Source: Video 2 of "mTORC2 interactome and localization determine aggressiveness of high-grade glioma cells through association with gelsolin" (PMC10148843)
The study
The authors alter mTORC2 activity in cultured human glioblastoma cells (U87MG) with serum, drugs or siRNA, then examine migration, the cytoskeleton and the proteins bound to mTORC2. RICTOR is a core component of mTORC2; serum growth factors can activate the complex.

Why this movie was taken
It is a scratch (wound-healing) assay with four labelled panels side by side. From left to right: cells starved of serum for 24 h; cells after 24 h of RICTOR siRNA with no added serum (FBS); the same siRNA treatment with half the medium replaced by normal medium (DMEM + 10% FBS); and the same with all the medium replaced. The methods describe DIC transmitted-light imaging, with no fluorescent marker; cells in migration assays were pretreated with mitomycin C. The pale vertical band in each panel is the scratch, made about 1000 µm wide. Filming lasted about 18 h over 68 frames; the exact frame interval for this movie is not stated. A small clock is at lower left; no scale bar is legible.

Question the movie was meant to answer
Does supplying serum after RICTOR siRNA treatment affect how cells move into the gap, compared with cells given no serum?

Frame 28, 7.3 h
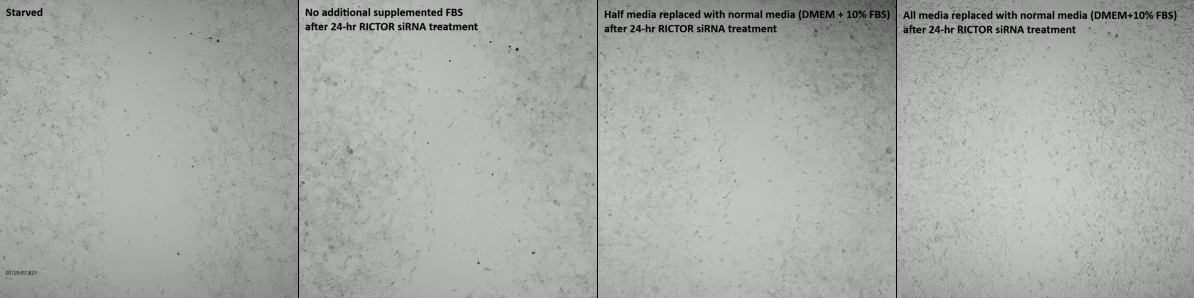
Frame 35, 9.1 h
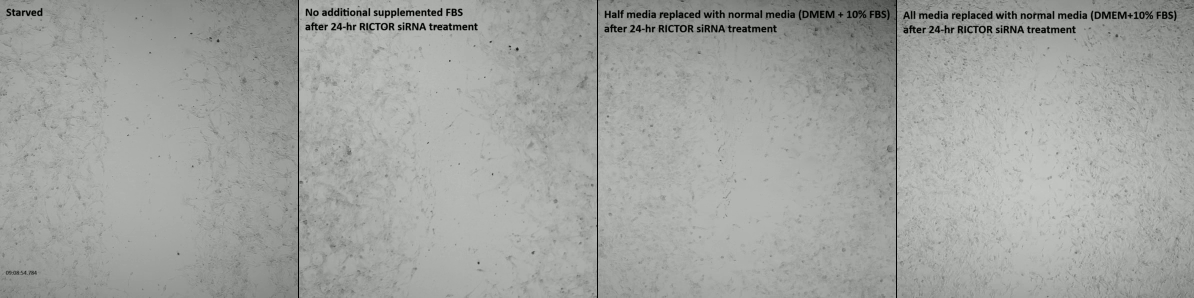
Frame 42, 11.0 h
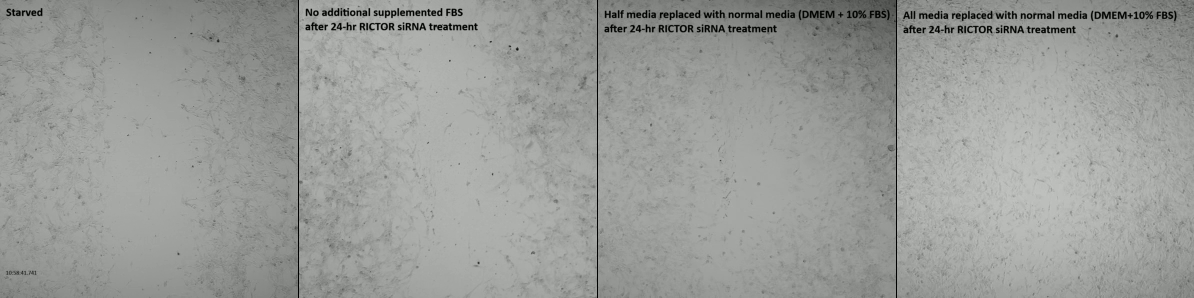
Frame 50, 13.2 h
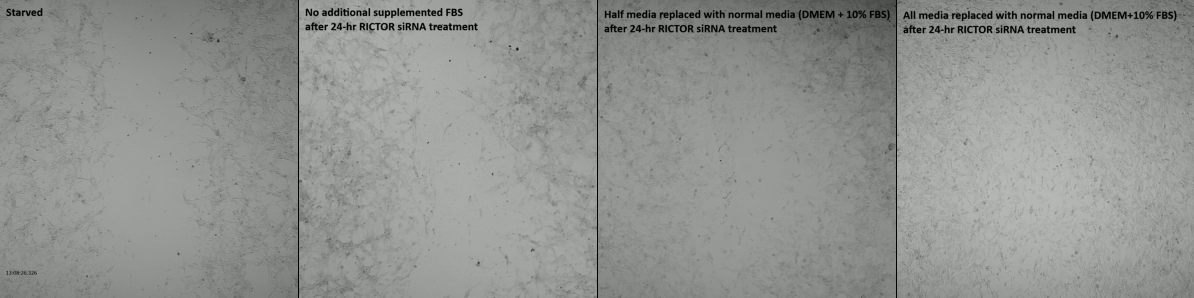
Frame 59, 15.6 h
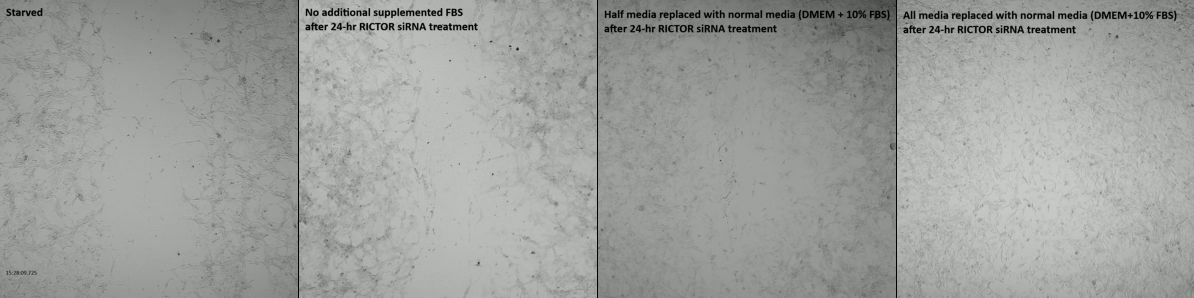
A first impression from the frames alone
Serum-deprived glioma cells reorganise into branching cords around bare spaces while the scratch stays open. Frames: scattered cells behind the margins link into strands by about 7 h. By 11-18 h these are branching cords around rounded bare patches, while the gap edges barely move. The starved culture, which had no RICTOR siRNA, does this too, so RICTOR loss is not required. Established: glioma and other mesenchymal-like cells can form networks when cell-cell traction dominates over spreading. Inference: without serum the cells stay contractile and motile but spend that activity pulling on neighbours, so migration is redirected rather than switched off. A gap-closure score would miss this.

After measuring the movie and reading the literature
Glioma cells without serum rearrange into a mesh
In one culture of glioma cells kept without serum, and in another given no extra serum, cells beside an open scratch gathered over 18 hours into a coarse mesh of strands around bare patches, a change that was weaker when serum was returned.

The pattern the first reader saw is real, in one field per condition. In the starved culture, and in the RICTOR-siRNA culture given no extra serum, scattered cells beside the scratch become strands around rounded bare patches. Coarse texture rises in 6 of 6 margin blocks of the starved culture (+0.177), 5 of 6 without added serum (+0.140), 5 of 6 with half serum (+0.114), and weakly with full serum (+0.064). Two other measures did not support a growth in bare area in the starved panel, so coarser spacing is established but patch area is not. The unsupplemented gaps stay nearly empty; the full-serum gap fills. Drift and focus do not explain this.

Did cells leave the patches, or disappear? In the starved culture 12 of 14 late-bare patches had outward flow above the median of shifted controls, against 7 of 14 before f26. Simulated cell loss gave no such signal and a simulated push did. So in that culture cells moved out. In the unsupplemented siRNA culture the same test failed: 4 of 12. Dark round bodies rose there and it was the least active culture, so cell loss or shrinkage remains a serious rival. With half and full serum the counts were 9 of 12 and 10 of 16, so outward motion is not unique to serum loss. Fed control cells also bundle into strands in two other movies.

Of the interpretation, one part stands: starved cells stay active, with pattern turnover like half-serum cells. That their migration is redirected into pulling on neighbours is untested; no force, adhesion or single-cell track is available. Density differs, no scramble siRNA panel exists, and the unsupplemented siRNA medium is reduced-serum Opti-MEM rather than serum-free. Starvation shows siRNA is unnecessary, but not that low mTORC2 activity is.

The paper shows the mesh in Fig. 1G at 18 h without describing it in the text I read, and plots gap distance. Supplement images could not be displayed. The nearest paper opened reports U87 networks in serum-free medium on Matrigel; contractile hole opening is known in smooth muscle. What is left as new is a U87MG scratch-margin case with graded serum.

Verdict: observation confirmed, interpretation partly supported, new case of a known kind. The useful point is a caution: a gap score can call a culture non-migrating while its cells still rearrange.

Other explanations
1. Density or free space (17%). For: half-serum right margin coarsened (0.38 to 0.56, then 0.47), left did not (0.42 to 0.38); densities differ. Against: dense full-serum margins coarsened least. Not excluded.

2. Cell loss, shrinkage or death (13%; the leading rival in no-FBS). For: no outward flow in no-FBS (4 of 12) and dark bodies rise 88 to 125. Against: 12 of 14 patches and the simulations in the starved culture.

3. Medium or transfection (7%). Fig. 1G labels the unsupplemented siRNA medium as reduced-serum Opti-MEM and the starved one as serum-free DMEM; no scramble siRNA panel; no fed culture without siRNA in this movie. Against: the mesh appears in both media.

4. Focus, lamp or compression artefact (3%). Against: no drift, debris stays sharp, panels differ.

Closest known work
Nearest opened: PMC8357010 (passages). U87 and U251 cells in serum-free medium on Matrigel form capillary-like tubes within 5 h. Same: cell line, no serum, networks. Different: seeded on Matrigel, not a scratch margin on culture plastic; no serum comparison seen.

PMC10008632 (passages): smooth muscle sheets open holes by contractility and retract into clusters; blebbistatin inhibits it. Same: cells moving out of opening holes. Different: muscle, 3D clusters, no serum comparison in passages read.

PMC5706568 (passages): RICTOR knockdown impairs melanoma tube formation on Matrigel and wound closure. Here a mesh is present despite RICTOR siRNA, but there is no fed control siRNA to compare.

PMC6327038 (abstract only): endothelial cell forces drive network assembly on matrix.

Lead only, recalled and not retrieved: Szabo, Perryn and Czirok 2007, linear networks of C6 glioma and other cells on plastic.

Left as new: only the U87MG scratch-margin case with graded serum.

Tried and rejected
Fixed-threshold bare area: did not show a steady rise; it misses a mesh visible by eye because faint texture between strands exceeds the threshold, so it neither supports nor refutes. Empty-circle radius at fixed dark fraction: flat in starved. TV-L1 flow speeds: empty-gap floor 0.27-0.53 px per 2 frames in the unsupplemented panels, so absolute speeds not used. First divergence run gave no output; redone, then counted per patch and checked against simulated loss and simulated push. Automatic gap width fails once a gap fills. Ten literature searches, several off target.

